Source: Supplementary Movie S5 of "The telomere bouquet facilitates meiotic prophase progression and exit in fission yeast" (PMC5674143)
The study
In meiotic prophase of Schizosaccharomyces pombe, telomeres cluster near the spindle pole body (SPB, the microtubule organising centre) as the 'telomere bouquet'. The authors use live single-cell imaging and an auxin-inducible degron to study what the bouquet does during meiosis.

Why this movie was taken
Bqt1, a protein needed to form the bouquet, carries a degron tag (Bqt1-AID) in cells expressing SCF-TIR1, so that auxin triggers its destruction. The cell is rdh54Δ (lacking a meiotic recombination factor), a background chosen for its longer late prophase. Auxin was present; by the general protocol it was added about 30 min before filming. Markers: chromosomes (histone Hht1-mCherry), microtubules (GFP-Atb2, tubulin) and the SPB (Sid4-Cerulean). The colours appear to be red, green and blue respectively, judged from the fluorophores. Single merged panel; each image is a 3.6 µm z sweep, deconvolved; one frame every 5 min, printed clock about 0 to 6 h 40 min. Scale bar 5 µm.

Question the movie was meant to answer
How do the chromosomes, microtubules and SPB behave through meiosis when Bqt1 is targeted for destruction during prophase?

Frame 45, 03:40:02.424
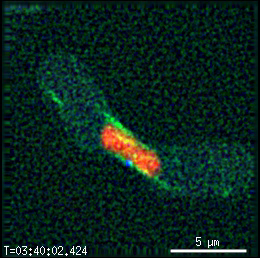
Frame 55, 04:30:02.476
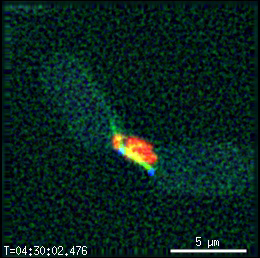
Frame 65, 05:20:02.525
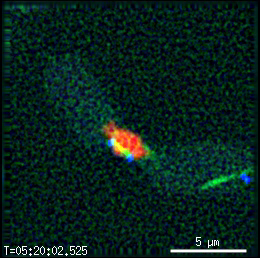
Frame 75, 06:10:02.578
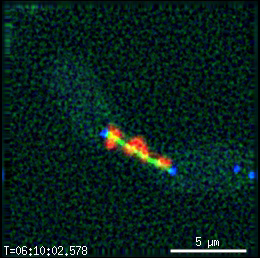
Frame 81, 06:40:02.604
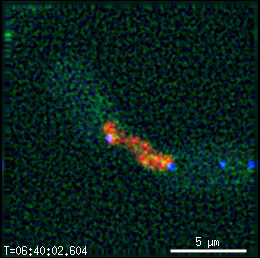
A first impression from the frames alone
A bipolar meiosis I spindle elongates normally in length but leaves nearly all chromatin at one pole. Two Sid4 poles joined by a GFP-Atb2 bar go from 2.4 to about 10 µm apart, while the Hht1 mass stays with one pole and none is visible at the other. At 4:30 most chromatin already lies to one side of the bar, so the bias appears early. Inference: SPB separation and spindle building were rescued or never lost, while productive kinetochore capture by one pole failed. This separates two functions usually lost together in bouquet mutants.

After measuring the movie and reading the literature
Spindle elongates but chromosomes stay at one pole
In one fission yeast cell made to lose its telomere cluster during prophase, the first meiotic spindle stretched to about 10 µm but carried no detectable chromosomes to its far pole, an outcome the authors already describe for this same cell.

The cause of this event cannot be tested in the movie, because kinetochores and the nuclear envelope are not marked. What follows is one cell.

The telomere bouquet lets fission yeast spindle pole bodies (SPBs) build a working meiotic spindle. Here Bqt1 was targeted for destruction during prophase. The first reader saw a bipolar meiosis I spindle lengthen while almost all chromatin stayed at one pole.

That is real, in 1 of 1 spindles in this movie. Two SPBs appear at frame 55, joined by a tubulin bar that grows from 2.5 to 10.5 µm by frame 62. Chromatin in the distal half falls from 29% to 1.7% within 10 min, and to zero by frame 59. At the distal pole a fragment of 0.2-0.8% of the chromatin would have been detected in each of frames 57-65, and none was. The one untreated control, Movie S3, sends chromatin to both poles. The other auxin movie, S4, shows a monopolar outcome, so there is no repeat.

Two details need correcting. Speed is normal, 0.31 against 0.32 µm/min, but the control first stays near 3 µm for 20 min and this spindle does not. And the bias at 4:30 is uninformative: the control is as uneven at similar length.

Some results go against a simple story. A piece with 14-16% of the chromatin moves outward and returns, so 'no capture' may be too strong; yet similar, smaller lagging pieces occur in the control. The retained pole later builds a second spindle, but it shortens from 8.0 to 4.7 µm and leaves a chain of chromatin without two clear masses. Total red fell by about 30% before elongation, so it is no conservation test.

The best description is the authors' own. The legend to Figure 8c, which shows this cell, says the spindle does not capture chromosomes, elongates at once and pushes one SPB away. They call it 'skipping metaphase', cite earlier work, and presume impaired centromere reassembly. Separate loss of these functions is therefore not new. Failed insertion of the distal SPB, known in bqt1Δ cells, remains a rival. An rdh54Δ effect alone is unlikely: 0 of 112 rdh54Δ cells had aberrant SPBs. Auxin alone is unlikely too: 0 of 38. Neither count isolates this subtype.

Verdict: real, mainly well described, and already reported for this very cell. Only length measurements and one weak lead are added.

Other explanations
Distal SPB not inserted in the nuclear envelope (0.3; can coexist with the best explanation). For: bqt1Δ SPBs are reported to detach or fail to insert, and the distal SPB lies at or outside the chromatin edge from frame 55. Against: one continuous tubulin bar joins both poles and elongates at control speed. Untested, no envelope marker.
rdh54Δ defect alone (0.03). Against: aberrant SPBs in 0% of 112 rdh54Δ cells and 50.5% of 109 bqt1Δ rdh54Δ cells; dysfunctional spindles 6.8% (n=102) without auxin, 63.5% (n=96) with. The exact subtype is not counted in either.
Auxin itself (0.02). Against: 0% aberrant SPBs in 38 cells with untagged Bqt1 plus auxin.
Hidden chromatin (below 0.05). Against: 3.6 µm z sweep and the detection limit. Raw z stacks were not available.
Cytoplasmic microtubules pushing one SPB (0.05). Against: the bar passes through the chromatin and ends at both poles.

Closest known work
PMC5674143 (source, opened) is nearest: same cell, same outcome, same interpretation. Left as new: only the length measurements and one returning piece of chromatin.
PMC5017736 (opened): nearest other paper. bqt1Δ cells, about half with impaired meiosis I spindles and SPB detachment; spindles often lack an SPB at one or both poles. Here both poles have SPBs, and Bqt1 is removed during prophase.
PMC8435293 (opened, passages): bqt1Δ sad1.2 self-assembled spindles without SPBs; also says centromeres can replace telomeres for SPB insertion. Here the SPBs are at the poles.
PMC7295595 (opened, passages): describes the constant-length phase II of normal spindles, the step missing here.
The paper's reference 28 for 'skipping metaphase' was not opened; I believe it is Tomita and Cooper 2007 (named). I tried one guessed id for Fennell et al. 2015, which was not in the open collection.

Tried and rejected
Early bias at 4:30 as a predictor: rejected, S3 is as uneven at similar length. Fully 'normal elongation': rejected, no plateau. Dim distal chromosome: rejected to 0.2-0.8%. A constant 0.6% distal signal and the 'gap to distal pole' values of a check: discarded, the signal vanished after masking the scale-bar label region. Strict conservation of total red: dropped. Clean chromosome segregation by the second spindle: rejected. A new separation of functions: rejected, the authors list bipolar spindles that skip metaphase beside monopolar spindles and no SPB-built spindle.

